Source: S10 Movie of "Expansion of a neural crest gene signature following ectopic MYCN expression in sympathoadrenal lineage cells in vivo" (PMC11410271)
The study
The authors express human MYCN, tagged with EGFP, in sympathoadrenal lineage cells of zebrafish larvae using the dbh promoter. These cells come from the neural crest and later form sympathetic nerves. The authors ask how MYCN affects their early differentiation, using larvae with EGFP alone as controls.

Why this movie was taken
It is part of live confocal imaging of a neural crest reporter. The larva is dbh:EGFP-MYCN crossed with sox10:mRFP, anaesthetised and embedded in agarose at 28°C. Magenta is membrane-bound RFP made by cells in which the sox10 reporter is or has recently been active; sox10 is a neural crest marker. Only this channel is shown; the EGFP-MYCN cells are not visible here. The view is a single panel cropped around the developing superior cervical ganglion, the first-formed sympathetic ganglion; the methods describe a 60 µm cube centred on it. Filming ran from about 70 to 118 hours post fertilization; the printed clock runs from 0 to about 47 h over 74 frames (roughly 39 min apart on average). No scale bar.

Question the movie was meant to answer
Where is sox10 reporter signal found in the region of this ganglion in a MYCN-expressing larva, and does it change over these two days?

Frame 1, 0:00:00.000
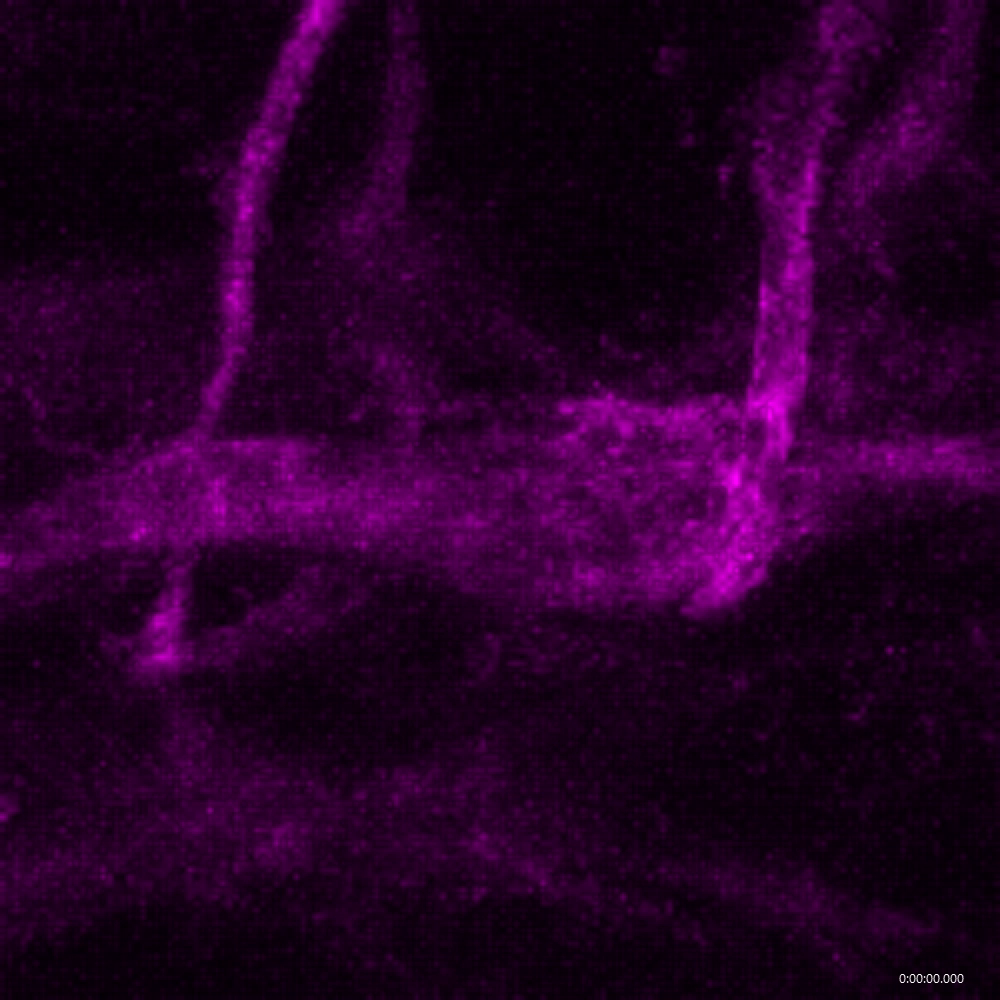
Sympathetic neurons of the superior cervical ganglion descend from migratory neural crest. In normal development the crest cells express sox10, gather beside the dorsal aorta under BMP signals, then switch on phox2b and dbh and lose sox10 as they become noradrenergic neuroblasts. Cells that keep sox10 mostly become glia: Schwann cells along nerves and satellite cells around neurons. MYCN, driven here by dbh, acts only once cells have entered the sympathoadrenal lineage. Membrane RFP is long-lived, so it can outlast sox10 transcription and still mark young neuroblasts.

At about 70 hpf, reporter membranes line two slender tracts that descend to a broad longitudinal band, and form a meshwork where the thicker, caudal tract meets it. The tracts are probably nerves with Schwann cells or their precursors. The band is mainly the elongated ganglion rather than a nerve: in the EGFP channel of the same recording, EGFP-MYCN cells overlap about 84% of its reporter signal. Its dimmer spaces are therefore likelier the nuclei and cytoplasm of membrane-labelled ganglion cells than reporter-negative neuroblasts, although glia lying above or below could add signal. In wild-type larvae too, this ganglion begins as several small aggregates (PMC3675015). A single time point shows neither migration nor loss of sox10 activity.

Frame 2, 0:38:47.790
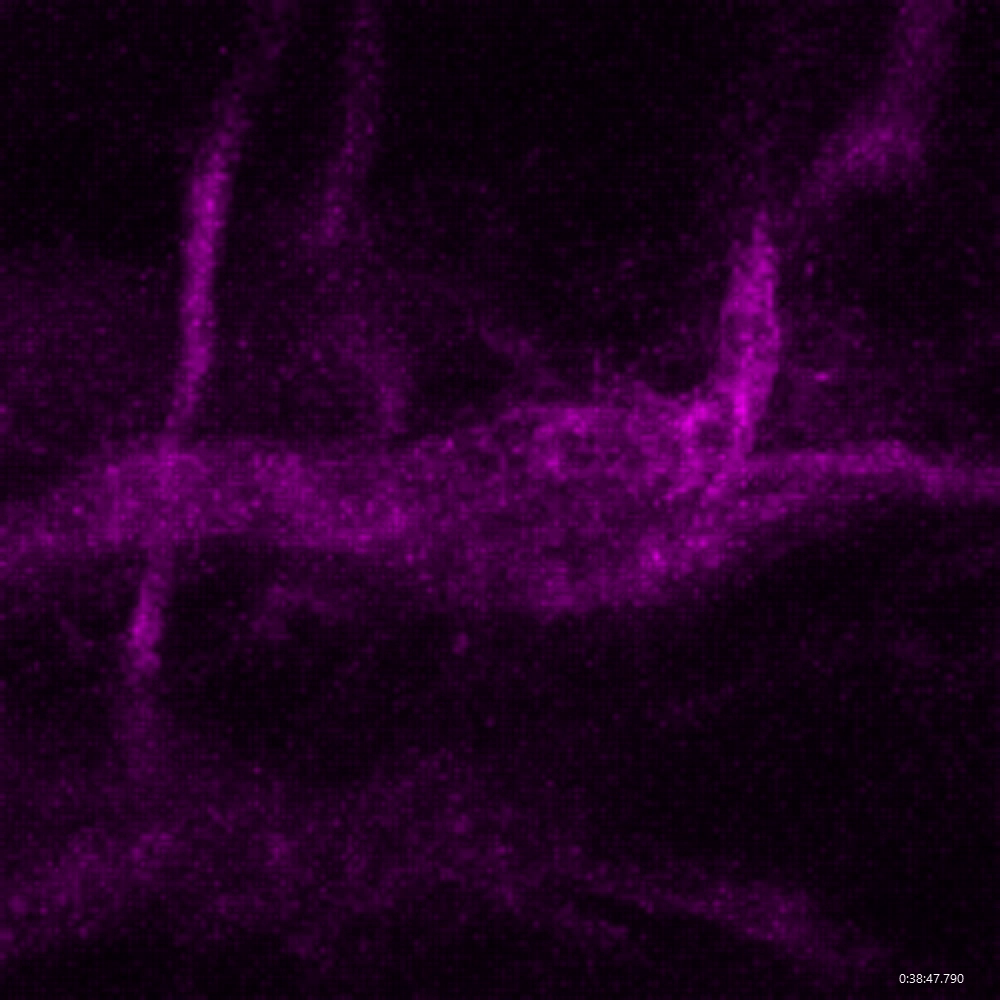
The sox10-reporter network keeps its layout over these 39 minutes: labelled membranes still line both tracts, the longitudinal band and the meshwork at their junction. That persistence fits a settled population, with ganglion cells in the band and probable glia or their precursors along the tracts, rather than crest cells streaming through. The thicker tract now fades out partway up, and the thinner one dims at its upper end. Membrane RFP should not disappear this fast through loss of sox10 transcription. Because both tracts dim and the whole network shifts together, a change in the depth or tilt of the larva is likelier than glial retraction.

At the junction, labelled membranes now outline small rounded gaps, and the strong patch at the lower end of the meshwork has weakened. The gaps may be bodies of membrane-labelled cells or unlabelled cells between processes, and a new optical level could reveal the same pattern. The thinner tract now appears to continue past the band, so it probably crosses it rather than ending there. Nothing yet shows cells entering or leaving the ganglion region.

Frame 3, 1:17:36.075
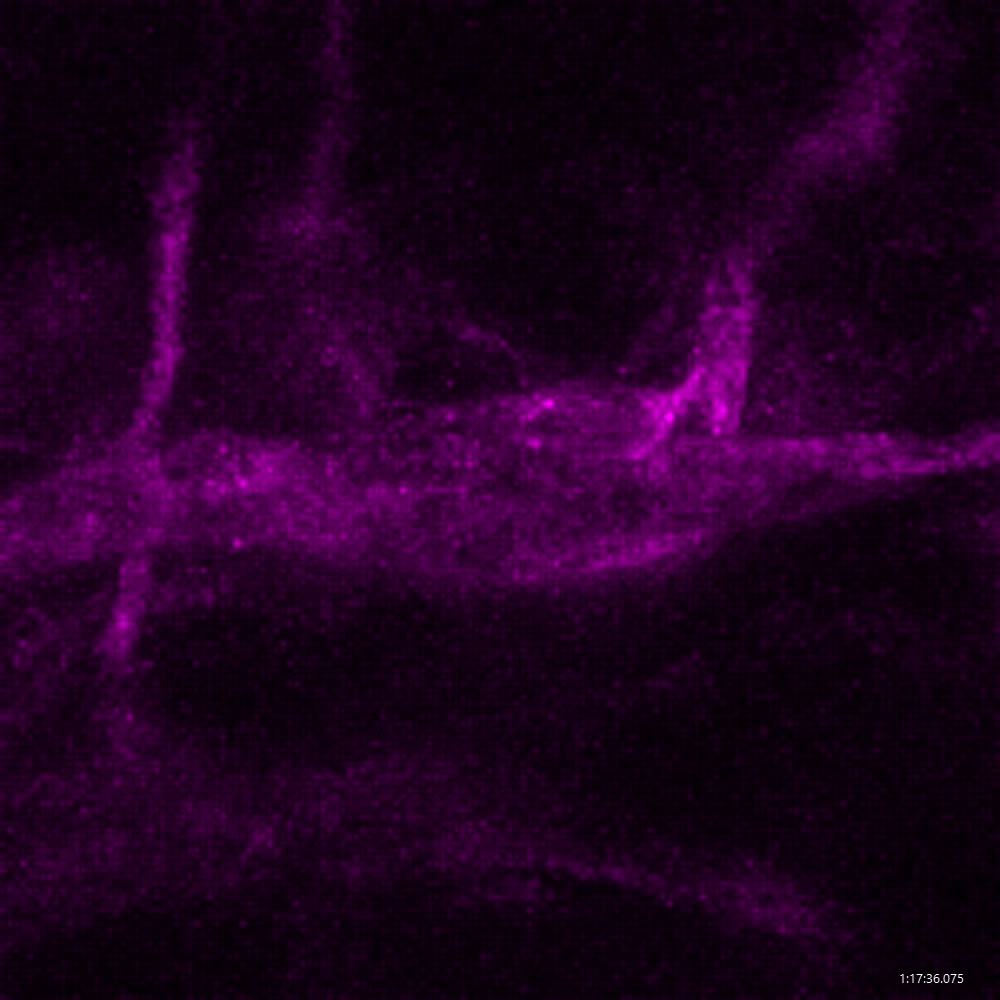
The sox10-reporter cells stay in place for a second interval, with both tracts, the band and their junction keeping their arrangement as the whole network shifts together, probably from growth or drift of the larva. What changes is the foot of the thicker tract. Its labelled membranes now split into two prongs, one slanting into the meshwork and one stopping near the band, with a dark gap between them. Glia or their precursors may be parting around a reporter-low cell or where a nerve branches, but a gap was already present here, so a shifted optical level could also expose an existing fork.

The rounded outlines within the meshwork are less distinct. Signal follows the lower margin as a smoother edge around a dimmer interior. EGFP-MYCN cells occupy that interior and the band in the EGFP channel of the same recording, and about 85% of the band's reporter signal overlaps them, so the edge need not be a glial coat around reporter-low cells; it could be the ganglion cells' own outer membranes. A fine process above the meshwork, faint before, is sharper. No labelled cell can be followed into or out of the region.

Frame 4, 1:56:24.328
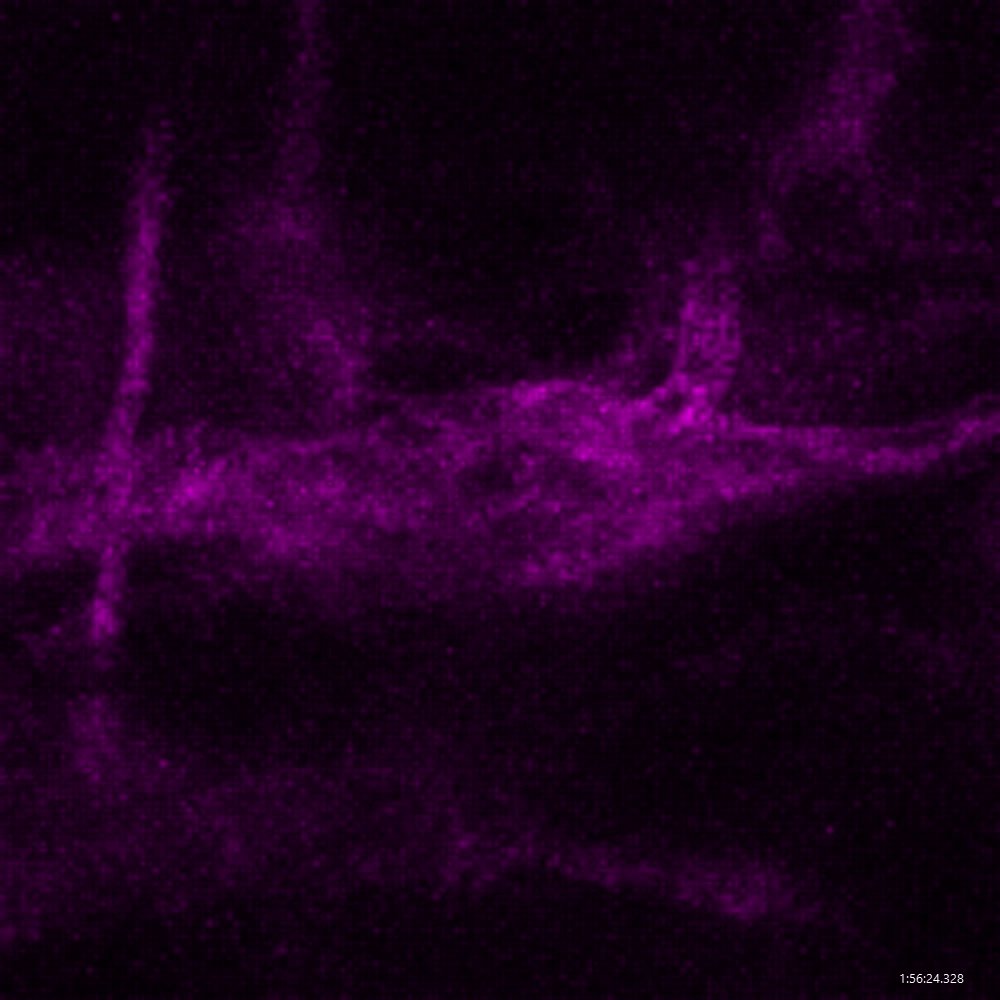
The sox10-reporter cells remain settled: both tracts, the band and their junction drift together again, and no labelled cell can be followed in or out. The fork at the foot of the thicker tract did not last. Its membranes now form two edges around a dimmer core, joining the meshwork through a small lattice with dark gaps, so the earlier idea of glia parting around a cell loses support. A tube-like outline would suit glia or their precursors wrapping a nerve, though a shifted optical level could also expose it.

Within the meshwork, signal is stronger below the upper edge and surrounds a few dim pockets, while the sharp lower rim has become broader and more diffuse. EGFP-MYCN cells lie in the band and meshwork in the EGFP channel, where reporter stands clearly above background almost everywhere, so the pockets may be the interiors of membrane-labelled ganglion cells; their outlines change at each time point and none can be treated as a persistent cell. The fine process above is no longer distinct, probably having left the focal level or retracted. Two hours in, reporter over the EGFP-MYCN cells is slightly weaker, too small a change to call loss.

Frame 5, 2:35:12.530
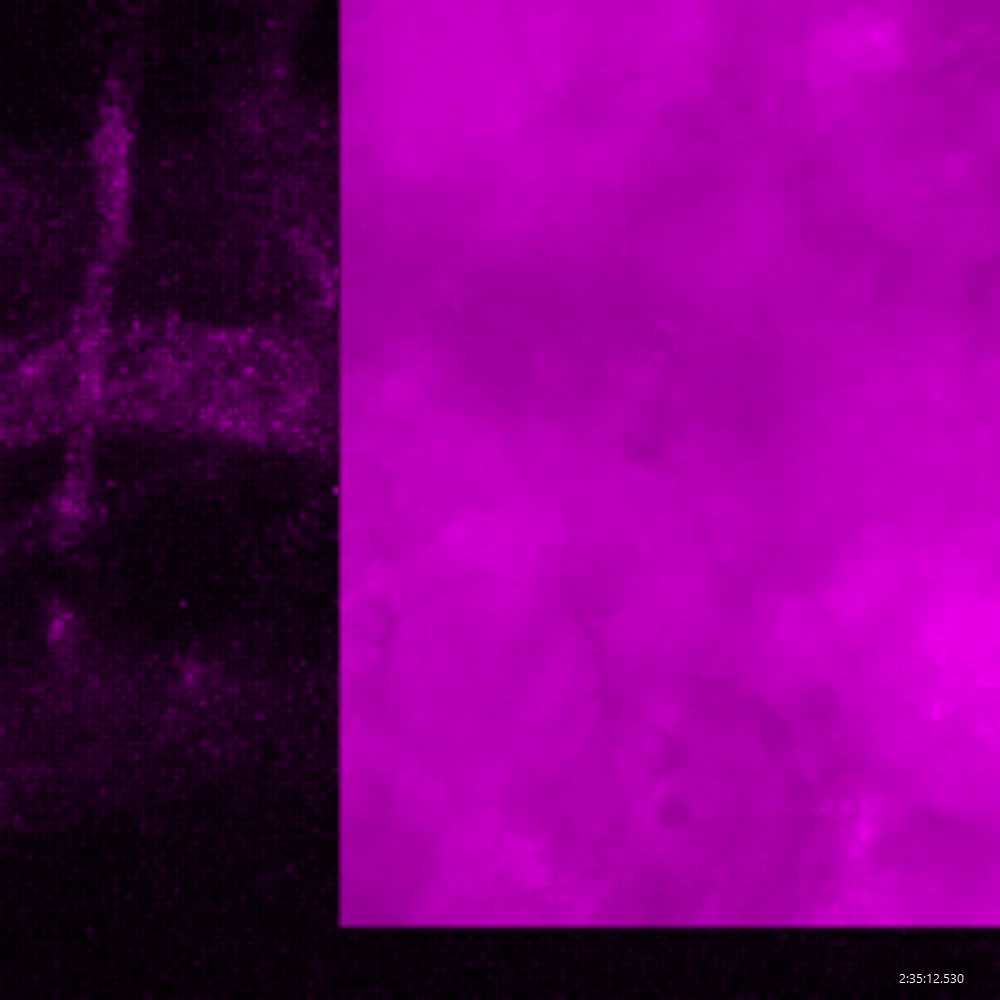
The sox10-lineage cells still in view remain settled. The thinner tract crosses the longitudinal band and continues beyond it, and both shift together by the largest step so far while the band keeps its width, so this is the larva growing or drifting, not cells migrating. Past a short gap below the band, labelled membrane in line with the tract is more compact than its earlier diffuse patch, probably the same glial process or precursor nearer focus. A small faint spot beside it could be another cell or process, but one appearance cannot establish arrival.

The junction, meshwork and thicker tract cannot be assessed: a sharp-edged, nearly uniform block with transmitted-light-like texture covers them, an acquisition or assembly fault rather than a surge in sox10 reporter. The tube-like membranes and dim pockets noted earlier therefore remain untested, and this time point says nothing about sox10-reporter cells in the probable ganglion region.

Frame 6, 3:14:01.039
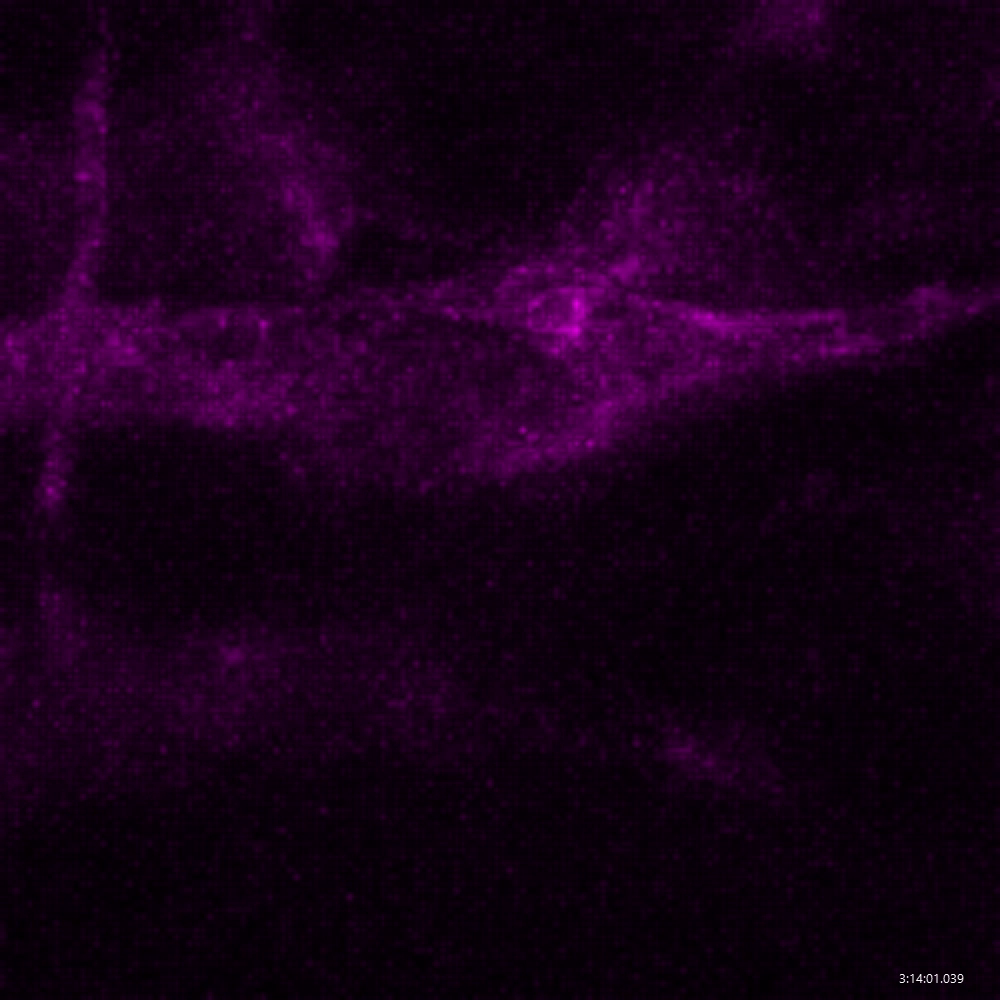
The sox10-reporter network has come through the lost time point: the junction is visible again, with labelled membranes still joining the band, meshwork and tracts, and no sign of a surge or collapse. In the EGFP channel of the same recording the ganglion is a row of EGFP-MYCN cells in two neighbouring groups along the band, overlapping about nine-tenths of its reporter signal. The dimmer meshwork interior with labelled edges is therefore occupied by MYCN cells that probably carry reporter membrane themselves, with any glial contribution unresolved. At the junction, bright membrane encloses a small rounded gap, which could be a wrapped neurite or part of one cell. The thicker tract is diffuse and interrupted above the junction, so its tube-like form cannot be confirmed.

Below the band, the compact membrane in line with the thinner tract has dimmed again, favouring a focus change. The small spot beside it persists but lies farther from the tract, opposite to the network's drift. It could be a moving cell or process, or one at another depth. A faint patch below the junction lay within the blocked area, so its arrival cannot be inferred.

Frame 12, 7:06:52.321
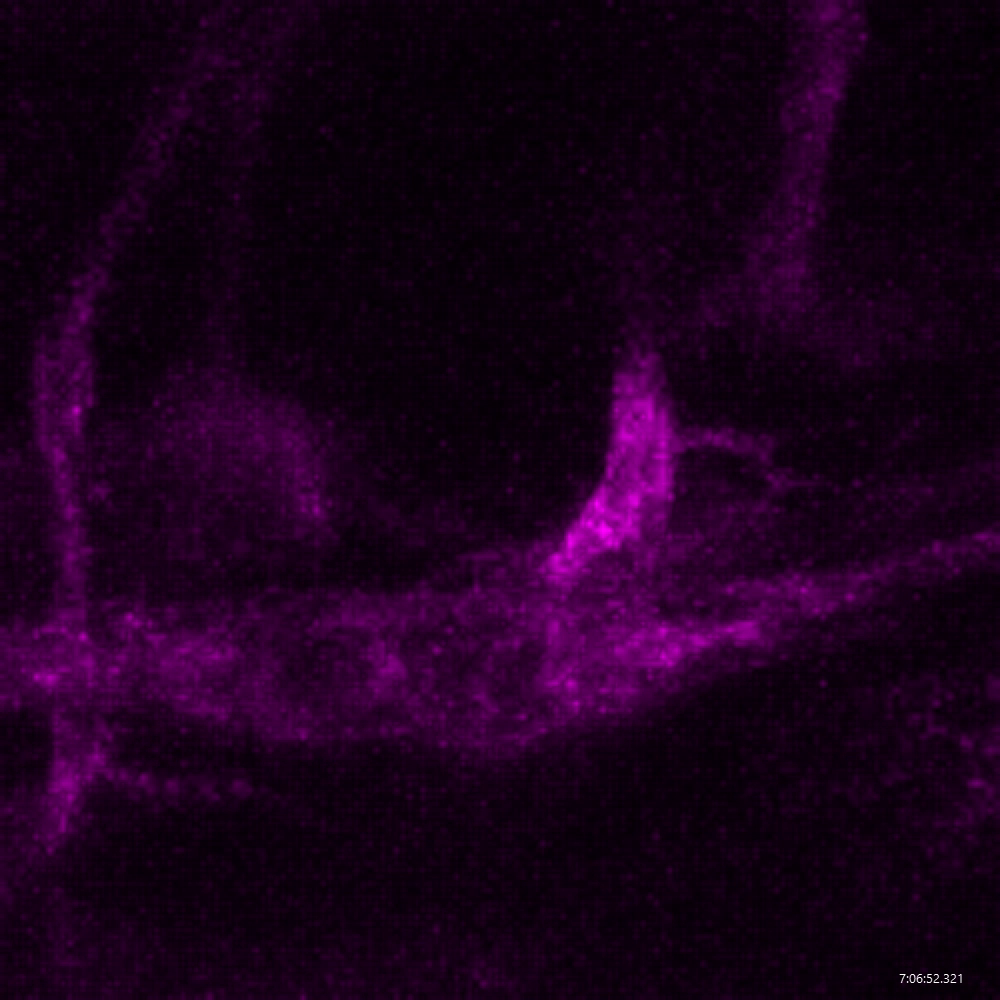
The sox10-reporter cells still form the same network after nearly four more hours. In the EGFP channel the ganglion is a continuous row of EGFP-MYCN cells along the band, overlapping over nine-tenths of the band's reporter signal, so the ganglion region holds a settled population that includes the MYCN cells themselves. At the junction, the small rounded gap lengthens step by step into a hollow, bright-edged stalk that leads into the foot of the thicker tract. It was therefore more likely a glia-wrapped nerve seen obliquely than a reporter-low cell.

In the last 39 minutes the whole network jumps together by about 30 µm and the tract becomes a compact, intense column. The larva itself moves only slightly, and the other way, in the wider view, so the cropped volume was re-centred; a change in the depth it includes explains the column better than new sox10 activity. Labelled membrane higher up is faintly linked to the column, probably as the same tract. A fine branched process beside it suggests the earlier one had left view, not that it retracted.

The meshwork's dim pockets coincide with EGFP-MYCN cells. The small spot below the band was lost before the jump, so it cannot be called a migrating cell.

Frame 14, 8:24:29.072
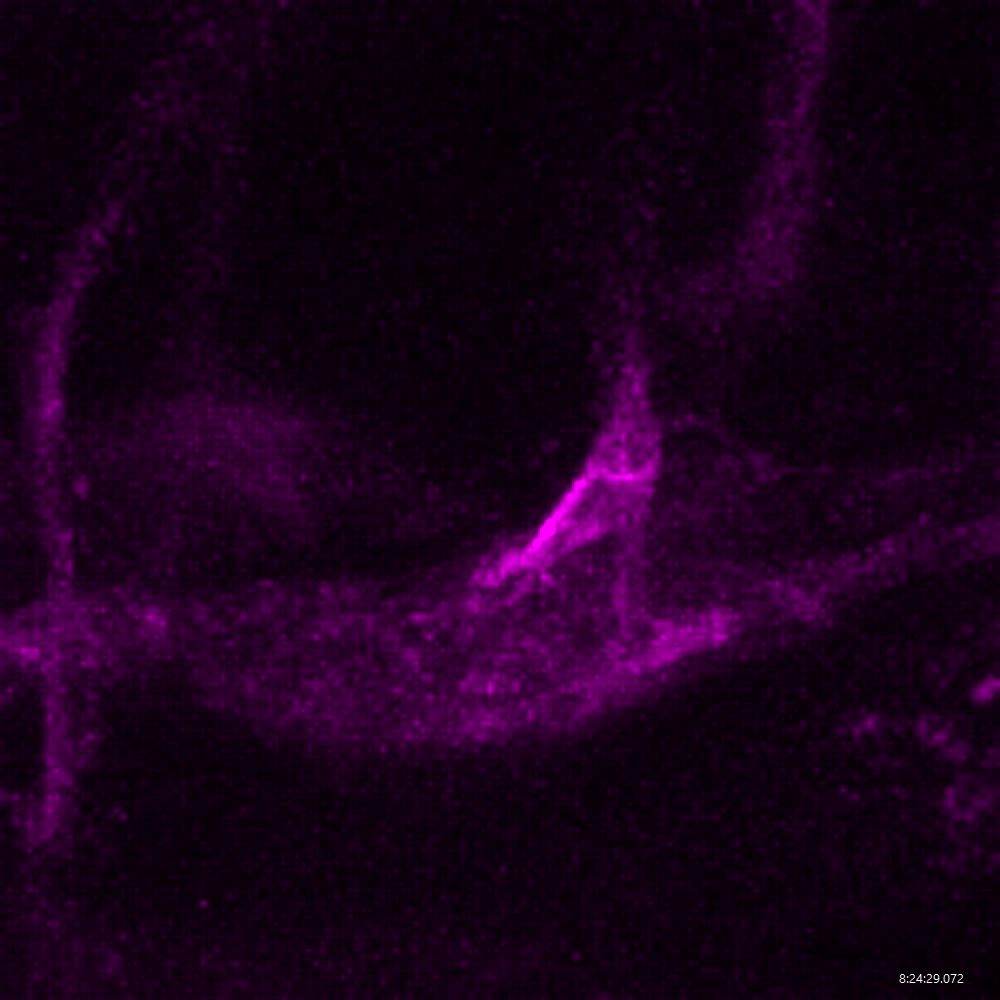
The sox10-lineage cells at the foot of the thicker tract now show a branched arrangement, probably glia or their precursors lining a nerve that divides. The column first opens into two labelled edges around a dimmer core. Its slanting limb then sharpens into a thin, intense membrane line along the band's upper margin, while a fainter limb drops straight to the lower rim. Two prongs were seen here early on, so I dismissed that fork too readily; it probably left focus. The slanting limb reaches farther along the band than drift explains, which could mean a glial process extending or a different depth. A new bright line crosses the tract above the fork, perhaps a boundary between two cells seen edge-on.

The ganglion itself begins to change shape: the band thins between the two tracts while the meshwork bulges beside the fork, and the EGFP-MYCN cells show the same division into a slender rostral group and a thicker caudal one. The beaded side process below the band is gone, by retraction or loss of focus.

Small labelled bodies appear caudal to the junction. In the wider view of this larva they belong to a beaded ribbon continuous with the strongly labelled organ behind the ear, probably the pectoral fin, so they are unlikely to be cells joining the ganglion.

